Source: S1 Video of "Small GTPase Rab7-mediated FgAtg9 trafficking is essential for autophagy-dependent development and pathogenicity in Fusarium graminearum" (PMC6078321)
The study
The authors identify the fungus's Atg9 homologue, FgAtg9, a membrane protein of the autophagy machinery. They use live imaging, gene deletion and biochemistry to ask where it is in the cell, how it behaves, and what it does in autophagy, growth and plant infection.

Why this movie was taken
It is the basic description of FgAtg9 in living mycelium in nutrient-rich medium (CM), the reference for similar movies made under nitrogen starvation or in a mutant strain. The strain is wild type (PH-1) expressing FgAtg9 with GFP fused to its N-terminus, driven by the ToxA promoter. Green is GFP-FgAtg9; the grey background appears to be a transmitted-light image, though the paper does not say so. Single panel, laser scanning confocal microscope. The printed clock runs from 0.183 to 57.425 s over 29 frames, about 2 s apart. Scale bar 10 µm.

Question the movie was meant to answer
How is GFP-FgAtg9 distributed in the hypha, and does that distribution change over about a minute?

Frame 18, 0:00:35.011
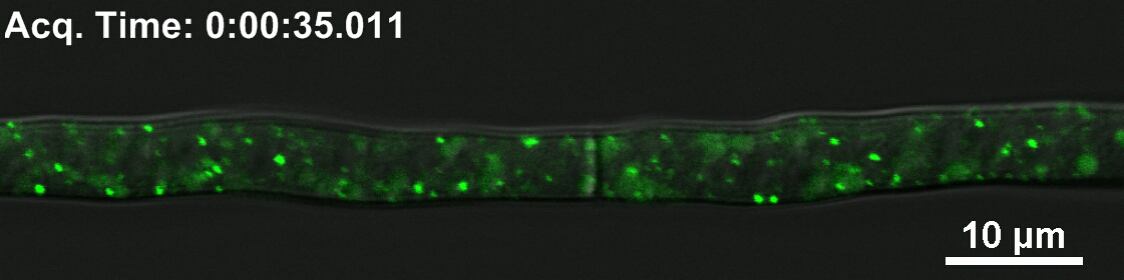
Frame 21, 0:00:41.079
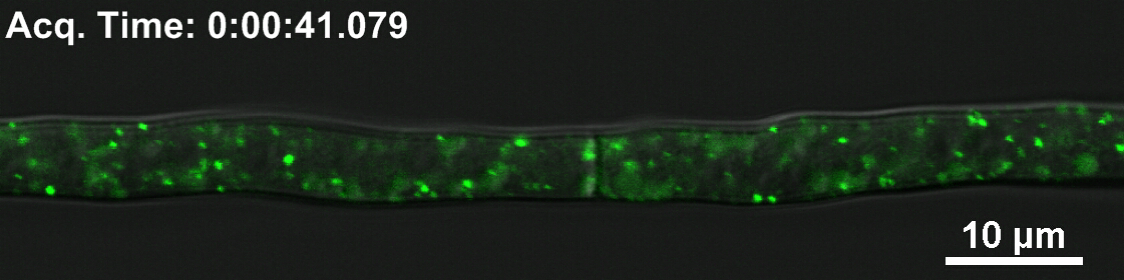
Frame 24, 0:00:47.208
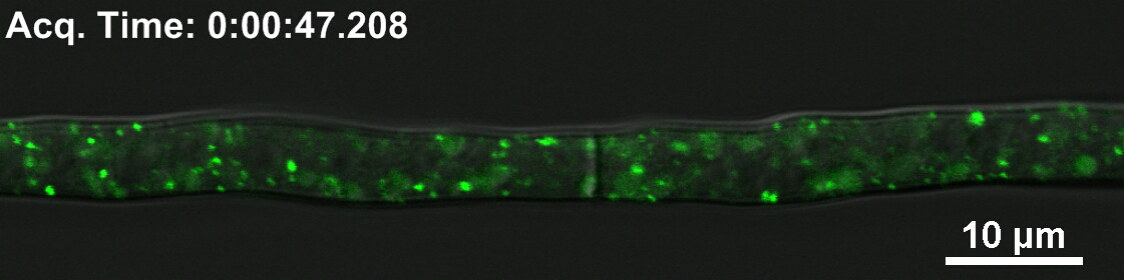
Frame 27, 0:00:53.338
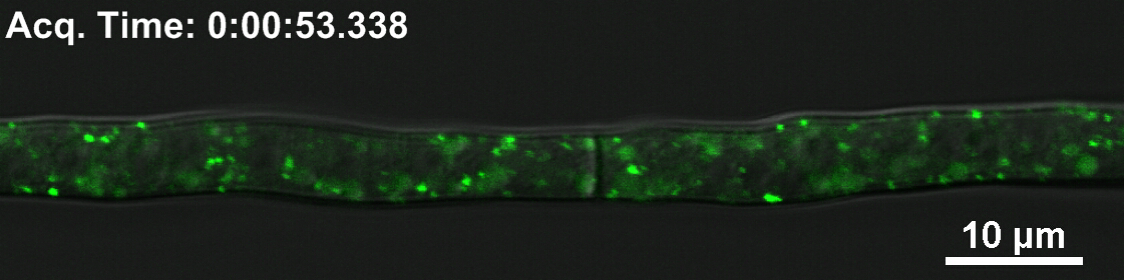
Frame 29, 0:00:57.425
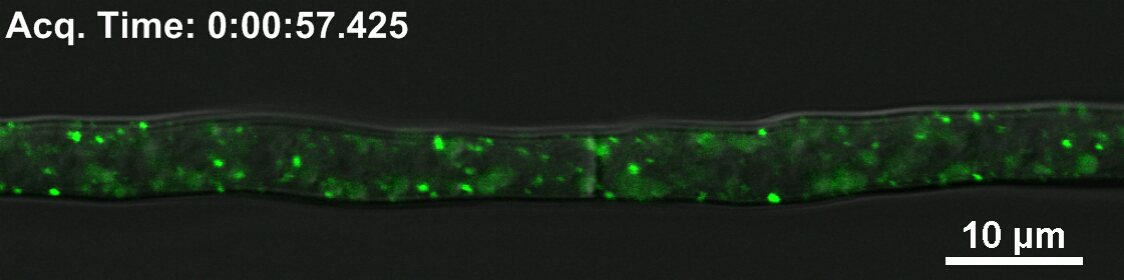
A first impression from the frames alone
Bright FgAtg9 carriers repeatedly reach one stationary hazy body and then disappear there. Seen: a hazy spot stays at the same place by the cortex in most frames of the close-up, from the first to the last. A bright punctum comes within about 1 µm of it in frames 17-19 and is gone by frame 20. Another approaches from above in frames 22-26, when a bright spot overlies the haze itself, and by frame 27 only the haze is left. A further bright spot beside it in frame 28 is gone in frame 29. Earlier, a small punctum hovers about 1 µm away for much of the first 18 s. Inference: this could be an acceptor or sorting organelle (endosome, vacuole or Golgi-like) where carriers dock, fuse or are released. The haze does not obviously brighten afterwards, so kiss-and-run or departure out of focus is as likely as delivery. The notes describe a stationary hazy body only in the other compartment and do not report repeated visits to one.

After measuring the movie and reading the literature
Autophagy carriers pass a hazy body by chance
A faint one-micrometre body that stays put in a fungal thread is passed by bright Atg9 carriers, but not clearly more often than other places along the edge, and it is no brighter once they have gone.

Atg9 is a membrane protein that travels on small carriers, so a fixed body that carriers repeatedly reach would be a candidate acceptor organelle. The first reader saw one: a hazy 1 µm spot at the lower edge of the left compartment. No marker, z-stack or faster series exists, so docking itself cannot be tested; visits and retained signal can.

The spot is real: it holds its place in 29 of 29 frames without drift and shows in the minimum projection. Two of the three late visits hold. A bright punctum stands 0.7-1.5 µm away in frames 17-19 and is gone in frame 20. Another nears in frames 22-25; in frame 26 one punctum lies on the haze and a second about 1 µm away, and both are gone in frame 27. The frame-28 spot belongs beside a larger neighbouring haze.

The inference that the place is special fails the reader's own test. The body has 4 arrivals where equally deep edge positions average 2.5, and 32% of these do as well. At two other thresholds it is again above the mean but matched by 15-19% of positions. That test is weak: about four extra visits would be needed to reach the control limit. A second measure agrees: around 28 hazy bodies mobile puncta are no denser than at shifted positions, and likewise in the DMSO control S2.

Delivery should leave signal behind. After frame 26 the body changed by 2.1±4.4 where 35 was expected. Over 42 visits the mean step is -2.3±1.3; simulated retention of a quarter of the load reads +6.4, so that much is excluded, while a tenth is not. Dilution into a larger membrane or brief contact also escapes this test, and display clipping limits photometry.

Results against my reading: the double loss in frames 26-27 is uncommon, 1.2% of bright puncta. In S1, 7 of 70 bright puncta near hazes were lost against 11 of 502 elsewhere, and 1 of 70 appeared there. Without this body it is 5 and 1 of 61, asymmetry p=0.069. The comparison is post hoc, depends on settings and is absent in S2.

The source paper already places FgAtg9 on late endosomes, TGN and by the vacuolar membrane in this medium, and Fig 1A shows puncta beside hazy bodies; cycling is claimed for starvation. The body is probably such a compartment (inference). In Neurospora, prevacuolar compartments were proposed as sorting centres, with vesicle entry unresolved.

Verdict: a real stationary body; the passages need no more than crowding and single-plane sampling.

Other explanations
1. Docking with brief contact (kiss-and-run), about 10%. For: core high in frame 20 without a resolved punctum, then baseline; S1 losses near hazes. Against: no clear excess of visits, not repeated in S2; an out-of-focus punctum gives the same rise.
2. Fusion with GFP retained in the body, under 2%. Against: simulated retention of 25% or more would be seen. Rapid dilution into a larger connected membrane escapes this test.
3. Haze is only out-of-focus puncta, about 5%. Against: fixed place in 29 of 29 frames, visible in the minimum projection.
4. Drift, bleaching or repeated frames: excluded as cause. Drift 0; all frames differ, mean GFP falls about 12%.

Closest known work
Nearest: PMC6078321 (opened), same strain and movie; reports vacuole and late-endosome association in CM and cycling in starvation. Left over: individual contacts in CM, which are not established here either.
PMC10124863 (opened, passages): Neurospora prevacuolar compartments of 1-3 µm, proposed as vesicle-sorting centres; whether vesicles move in and out could not be determined. Similar body size; other fungus, marker RAB-7.
PMC9359993 (opened, passages): kiss-and-run of Rab5/Rab11 vesicles with sorting endosomes, residence times measured; worm and HeLa cells, not Atg9.
PMC5891424 (abstract only): mammalian ATG9A leaving recycling endosomes.
PMC13534743 (abstract only): yeast Atg9 vesicles diffuse, shielded from improper fusion by Atg23.

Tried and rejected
Arrival excess at the body: above control mean, within chance, low power. Retained signal: none; simulated control shows 25% retention would be seen. Enrichment of puncta around all hazes: none within 1 µm in S1-S3, S4 not significant; apparent enrichment in S5 and S6 rejected because peaks inside textured vacuoles (S5) and near-static puncta (S6) are counted. Loss/appearance asymmetry: S1 only, at some settings, weaker without this body.

